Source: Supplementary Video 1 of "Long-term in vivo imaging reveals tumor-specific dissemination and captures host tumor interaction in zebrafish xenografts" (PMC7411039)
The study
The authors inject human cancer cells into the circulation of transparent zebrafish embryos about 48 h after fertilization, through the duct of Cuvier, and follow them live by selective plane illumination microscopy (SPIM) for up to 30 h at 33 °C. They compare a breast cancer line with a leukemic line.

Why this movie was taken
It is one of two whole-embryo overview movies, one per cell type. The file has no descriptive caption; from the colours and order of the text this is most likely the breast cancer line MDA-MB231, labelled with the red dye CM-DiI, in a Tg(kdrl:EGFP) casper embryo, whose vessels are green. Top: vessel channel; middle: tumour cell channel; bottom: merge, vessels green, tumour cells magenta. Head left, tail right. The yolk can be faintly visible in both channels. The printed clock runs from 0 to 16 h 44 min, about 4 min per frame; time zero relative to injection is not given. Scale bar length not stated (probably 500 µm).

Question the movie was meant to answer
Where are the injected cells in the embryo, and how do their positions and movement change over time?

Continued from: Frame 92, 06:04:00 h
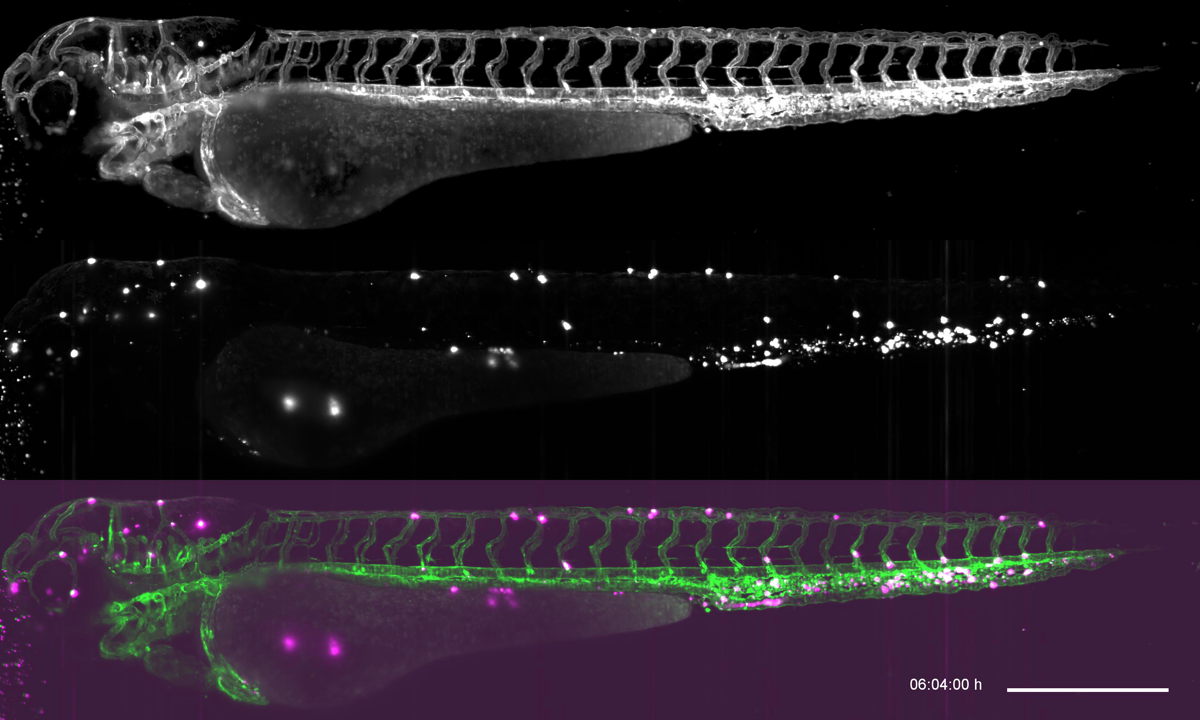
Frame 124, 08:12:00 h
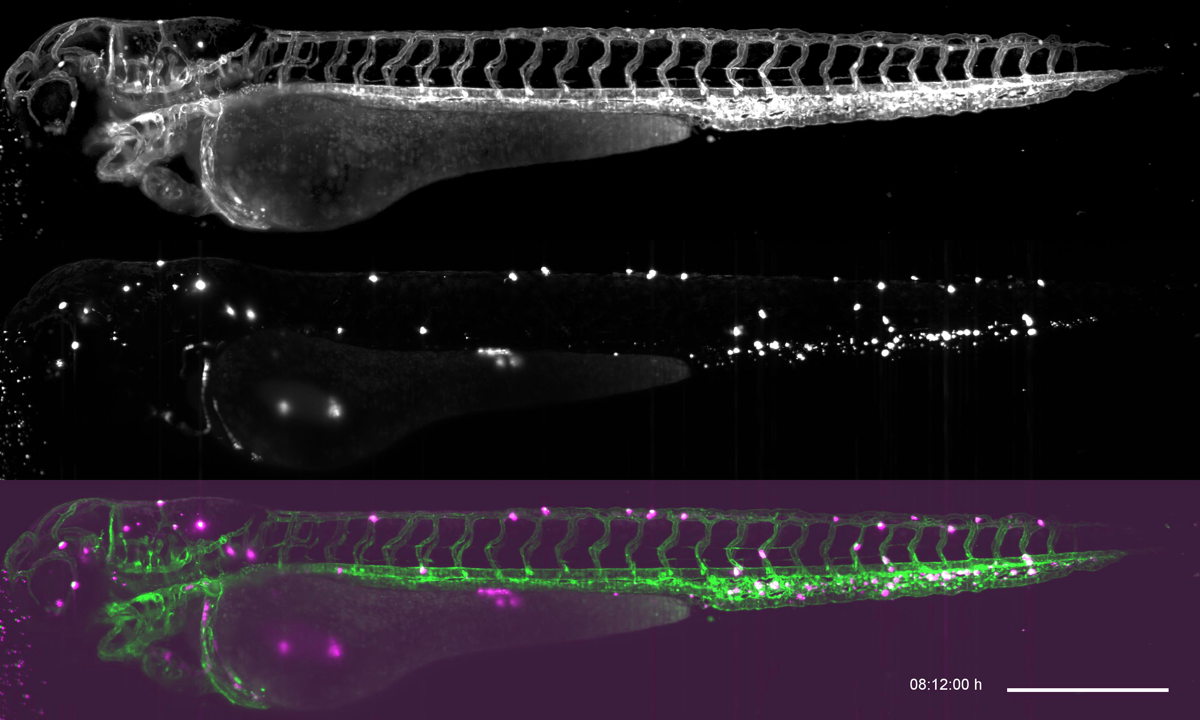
Blood pressure appears to be squeezing lodged tumour cells through narrow vessels, with direction depending on the branch. In the tail, a cell near an intersegmental root at 6:04 climbed in steps and reached the dorsal vessel by 7:52; in a neighbouring branch another rose to it within about 12 min (7:00–7:12). Further forward, a cell that appeared at the dorsal vessel by 6:36 worked ventrally, in the same branch where an earlier cell had descended. In the dorsal vessel, a mid-trunk cell in place since 0:00 slid headward at about 6:52–7:08, and a more anterior one has stepped headward since 7:44. Arterial branches normally carry blood up and venous ones down, so this fits flow-driven passage, although crawling cannot be excluded.

The caudal plexus behind its front has lost about a quarter of its bright CM-DiI area since 6:04, while long-held dorsal cells have not dimmed; cells or clumps have probably washed out, though their exit was not seen.

Circulation continues, with sparser tracks than in the first hours: a trunk axial vessel at 7:08, the ventral tail vein and a trunk intersegmental vessel at 7:52, and the duct of Cuvier at 8:12. Behind the head, one cell has held since 7:04; its neighbour's site emptied at 7:16 and was refilled by 7:24.

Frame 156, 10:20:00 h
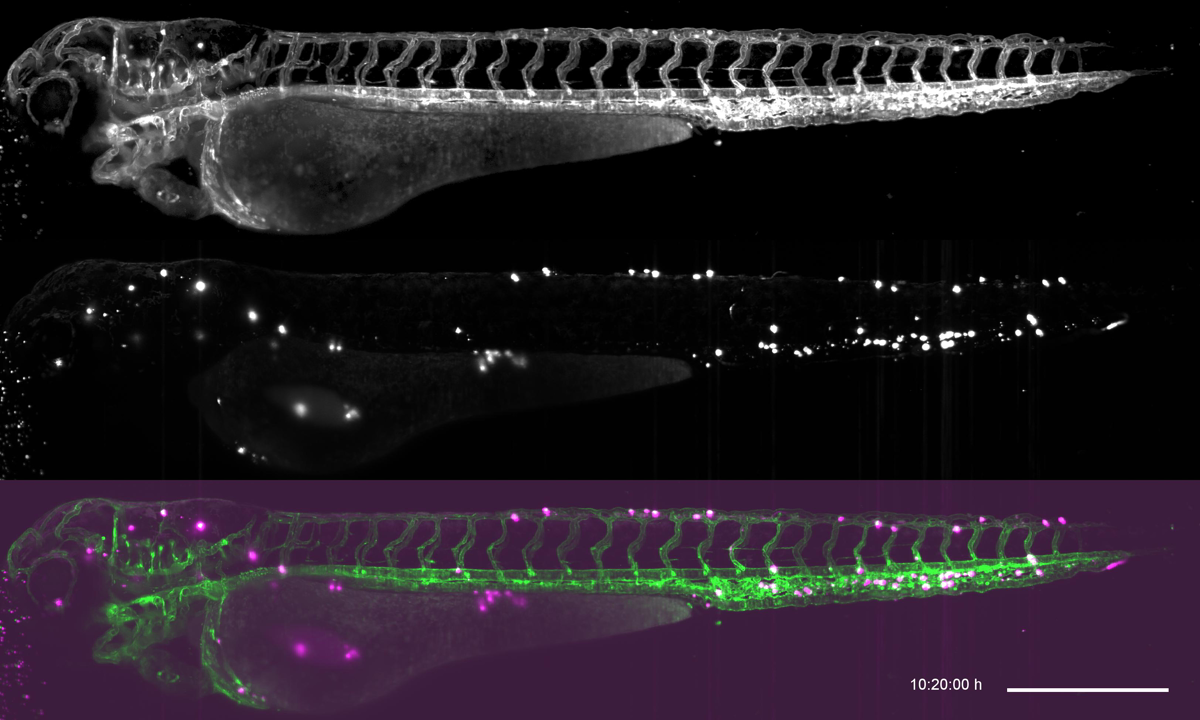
Flow is still redistributing tumour cells, even as the mid-trunk dorsal vessel accumulates them. The duct of Cuvier track had gone by 8:16, and CM-DiI streaks marked trunk and tail axial vessels around 8:32. The mid-trunk dorsal group gained one cell at 8:52 and another at 9:32, then lost the cell that had slid there earlier soon after 10:08. The anterior dorsal-vessel cell kept stepping headward, more than one intersegmental spacing in all, and vanished after 9:04; another lodged briefly near its old site from about 9:08 to 9:40. Cells that shift in this vessel tend to go headward, fitting slow squeezing by flow.

Tail branches keep their own directions: one intersegmental cell slid ventrally by 8:56 and has held near the root, as in a venous branch, whereas two others climbed, one nearing the dorsal vessel by 8:40 before it vanished and one reaching it by 10:20. Behind the head, one of the pair left between 10:04 and 10:20, so over two hours of arrest is still reversible.

New bodies over the upper yolk, and spreading of the older cluster there, suggest cells in deep or far-side vessels rather than only yolk deposits. The caudal plexus still retains many bodies, but its front has thinned and its small puncta have fallen by over a third, perhaps through washout or fragment clearance.

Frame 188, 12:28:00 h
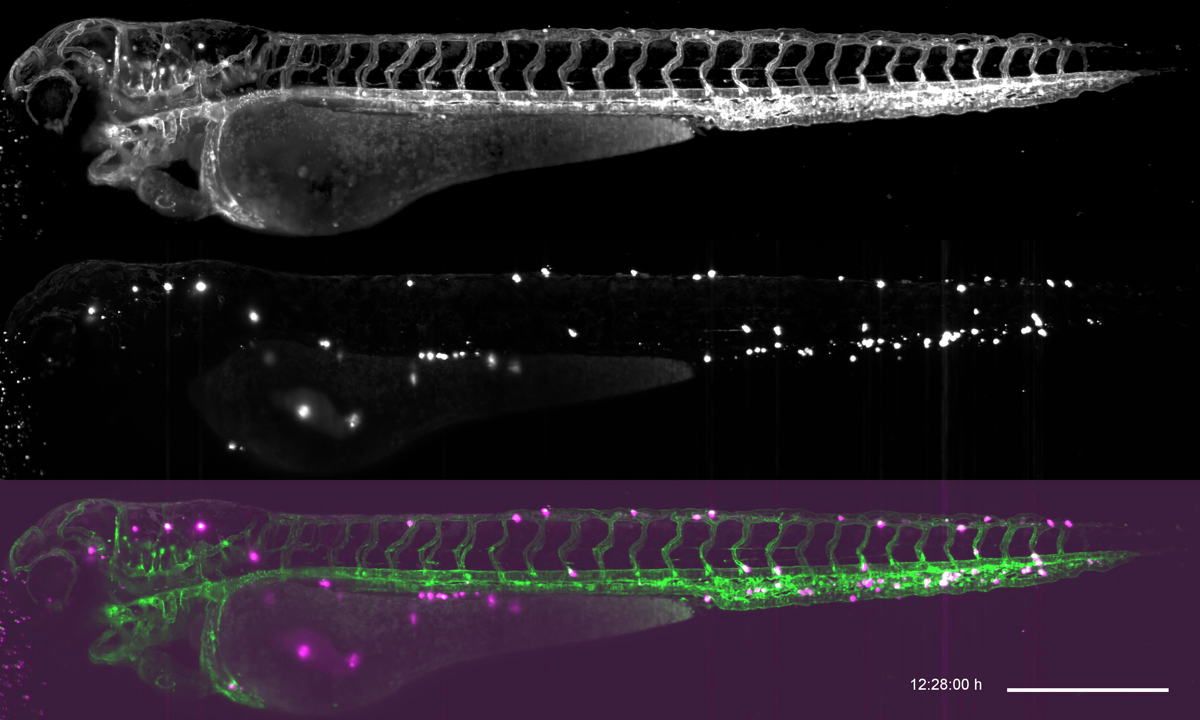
Tumour cells are probably being redistributed within gut-associated vessels beneath the trunk axial vessels. At 11:04 the cluster at the dorsal yolk margin had a row of small bodies along its upper edge. By 11:24 larger cells had appeared ahead of it, and by 12:28 they form a single-file row while only a couple of blurred bodies remain behind. A row fits confinement in a narrow supraintestinal or subintestinal vessel, fed by forward squeezing, new arrivals or both, and strengthens the case that these were not simply yolk deposits. The rounder pair lower on the yolk differs: it sits at the ends of a faintly CM-DiI-labelled oval, which has begun to deform, so it is probably material held in a pocket within the yolk.

Mid-trunk accumulation has stalled: the neighbouring dorsal-vessel trio fell to two by 10:48, and to one after the middle cell crept headward toward its stationary neighbour and vanished by about 11:32. Other cells there held, and one that lodged further forward by 11:44 has stayed. Trunk intersegmental roots still turn over quickly, whereas the caudal plexus retains many bodies. Traffic is sparser but not stopped: streaks marked a trunk axial vessel at 10:44 and the ventral tail vein at 12:04, though none was seen in the duct of Cuvier.

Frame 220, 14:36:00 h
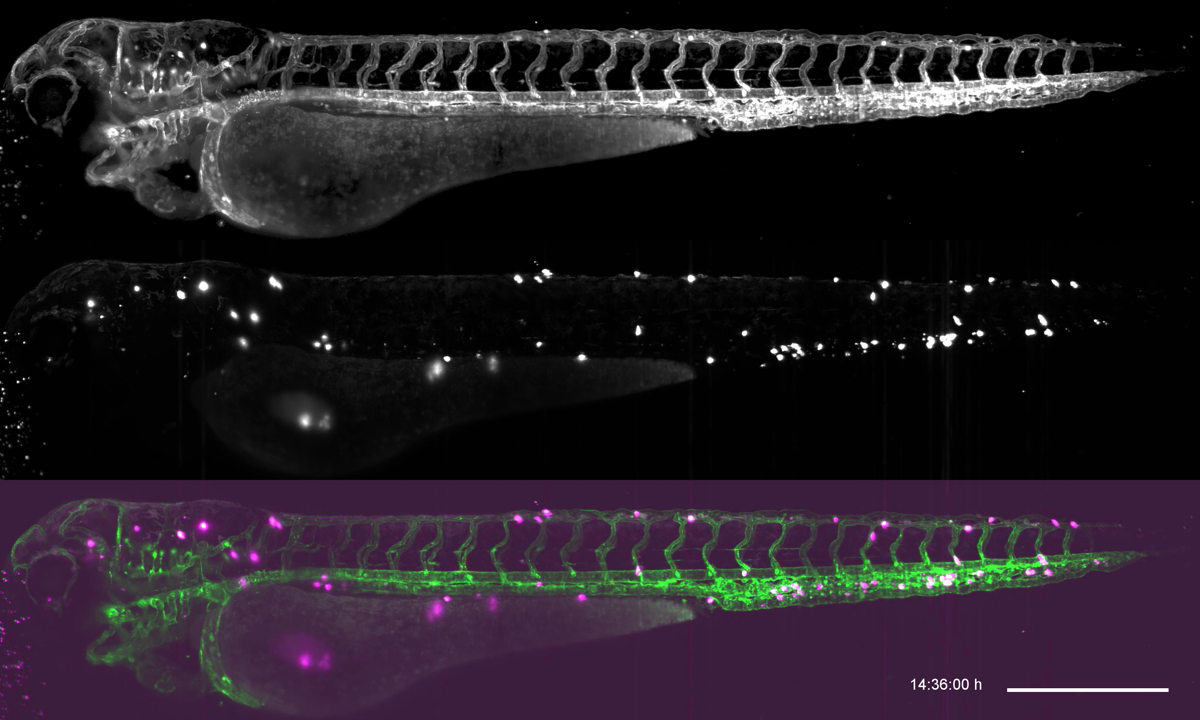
The gut-associated vessel is clearing its tumour cells, which supports movement through a narrow lumen. The row at the dorsal yolk margin lengthened headward by 13:12, opened into gaps by 13:32 and lost its front cells after 13:52. By 14:36 only one sharp cell and a few blurred bodies remain there. Over the same period cells gathered further forward beneath the trunk axial vessels; some may have come from the row, though individual paths cannot be traced. Headward flow pushing the cells along is the likely cause.

The rear body of the lower yolk pair moved up to the front one between 12:32 and 12:52 as the faint oval around them rounded up, then held. This fits material shifting in a soft yolk pocket better than passage along a vessel.

Circulation persists in bursts: at 13:08 CM-DiI tracks marked the ventral tail vein, a trunk axial vessel and the duct of Cuvier, at 13:20 the duct and vessels behind the head, and at 14:16 a trunk axial vessel. A tail cell held at an intersegmental root since about 8:40 climbed abruptly at 13:24–13:28 and has since crept nearly to the dorsal vessel. In the dorsal vessel a vacated anterior site was briefly refilled around 13:32, a mid-trunk cell left its site at 13:48, with one soon lodged just headward, and another has stayed nearer the head since 13:52. Other mid-trunk and tail cells hold, and the caudal plexus still retains many.

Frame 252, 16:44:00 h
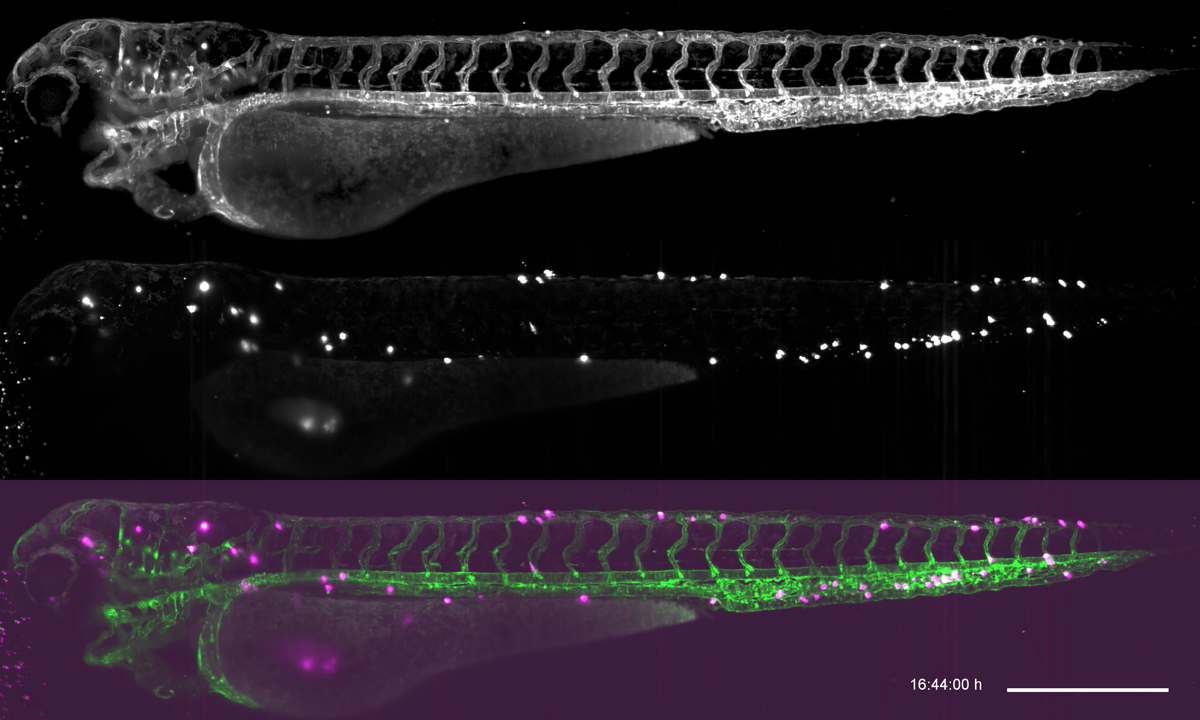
At the end of the recording, the tumour cells still divide into a held population and a mobile one, and flow continues to reshuffle the latter. The anterior mid-trunk dorsal-vessel group has kept its place, its front site filled since 1:20. Behind it, a site filled since 2:36 emptied just after 15:52, so even about 13 h of apparent arrest was reversible, if one cell held it throughout. Another site emptied by 14:56, while two nearby sites filled; the emptied site was reoccupied by 16:24, again suggesting that vessel geometry favours trapping. Trunk intersegmental roots still turn over, and in one vessel a cell that had sat at the root since about 16:16 has risen and drawn out since 16:36. Pressure is probably squeezing it up a narrow lumen, although crawling would look similar.

The deep cells at the dorsal yolk margin have nearly cleared: one blurred body left by 15:20, the other by 16:24, consistent with a vessel emptying. A sharper neighbour held throughout, while smaller cells lined up briefly ahead of it around 15:40.

The front of the caudal plexus has thinned further, while cells remain concentrated further back. The endothelium appears intact, but neither extravasation nor cell death can be resolved here.

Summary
The embryo's blood circuit spreads the human tumour cells, while narrow or slow-flowing vessels hold them. At 0:00 CM-DiI-bright bodies already occupied the caudal plexus, dorsal longitudinal vessel, intersegmental roots and head. Brief streaks, probably cells carried in blood, marked the trunk and tail vessels, an intersegmental branch with the ventral axial vessel (1:04), the duct of Cuvier and the heart region (0:00, 2:36, 3:36, 4:16), consistent with venous return and recirculation. They became sparser after the first hours, with later bursts at 8:12 and 13:08–13:20.

Arrest was often reversible: sites in intersegmental and dorsal vessels emptied after minutes to hours, one after about 13 h (2:36–15:52), while another stayed filled from 1:20 to the end. Other cells crept: up some tail intersegmental vessels, down another, and mostly headward in the dorsal vessel. Mid-trunk dorsal-vessel cells accumulated until about 10:20, then partly dispersed. A single-file row formed at the dorsal yolk margin by 12:28 and had largely cleared by 14:36. The caudal plexus lost nearly half of its bright area behind the front between about 4:00 and 16:44, and its small puncta became far fewer. The kdrl:EGFP network stayed intact. Wedging, adhesion and blood pressure together probably explain this.

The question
The movie answers this partly. It clearly shows where most signal lies: the caudal plexus throughout, the dorsal vessel and intersegmental roots, and changing sites in the head, beneath the trunk vessels and over the yolk (0:00, 3:56, 10:20, 16:44). It also shows how positions change: a mobile population with streaks (0:00, 1:04), rapid turnover at trunk roots, and longer-held cells in the dorsal vessel and plexus.

At 4 min spacing, identities, speeds and flow direction are mostly uncertain. The overview cannot resolve extravasation, death, or whether a bright body is an intact cell, and depth over the yolk is ambiguous. The frames do not identify the cell line. The companion overview movie, from another embryo, shows hardly any streaks, but with one embryo each this cannot be assigned to cell type.

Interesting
1. Particular dorsal-vessel sites emptied and refilled (1:12–1:20; 14:56–16:24), as did one behind the head (7:16–7:24). Local lumen shape or branch flow may create traps. Confidence is moderate, because an unseen return of the same cell is possible. Map lumen diameter and blood velocity at high speed, then inject inert beads of matching size and stiffness.

2. Small CM-DiI puncta in the caudal plexus fell to about a third, most steeply between 8:00 and 12:00, after the bright area behind the front had begun to drop at about 5:00. Cells may have washed out, and fragments may be washed out or taken up by macrophages or by scavenger endothelium, which takes up circulating nanoparticles through Stab2 in zebrafish (PMC9665412). The decline is clear, but the cause is uncertain; a long-held dorsal cell kept its bright area, so general dye fading is a weaker explanation. Use a stable cytoplasmic label, a macrophage reporter, and macrophage or stabilin loss.

3. Creeping direction depended on the vessel. One tail intersegmental vessel carried cells down on separate occasions (1:24–3:40; 6:36–8:56), while others carried them up (7:00–7:12 and 8:28–10:20 in one; 7:24–8:40 and 13:24–14:52 in another). Arterial and venous flow is the simplest explanation, because randomly crawling cells should not share a branch's direction, but guided crawling remains possible. Confidence is good for the movement, moderate for the mechanism. Image single vessels rapidly with an arterial–venous reporter, reversibly slow the heart, and inhibit tumour-cell actomyosin before injection.

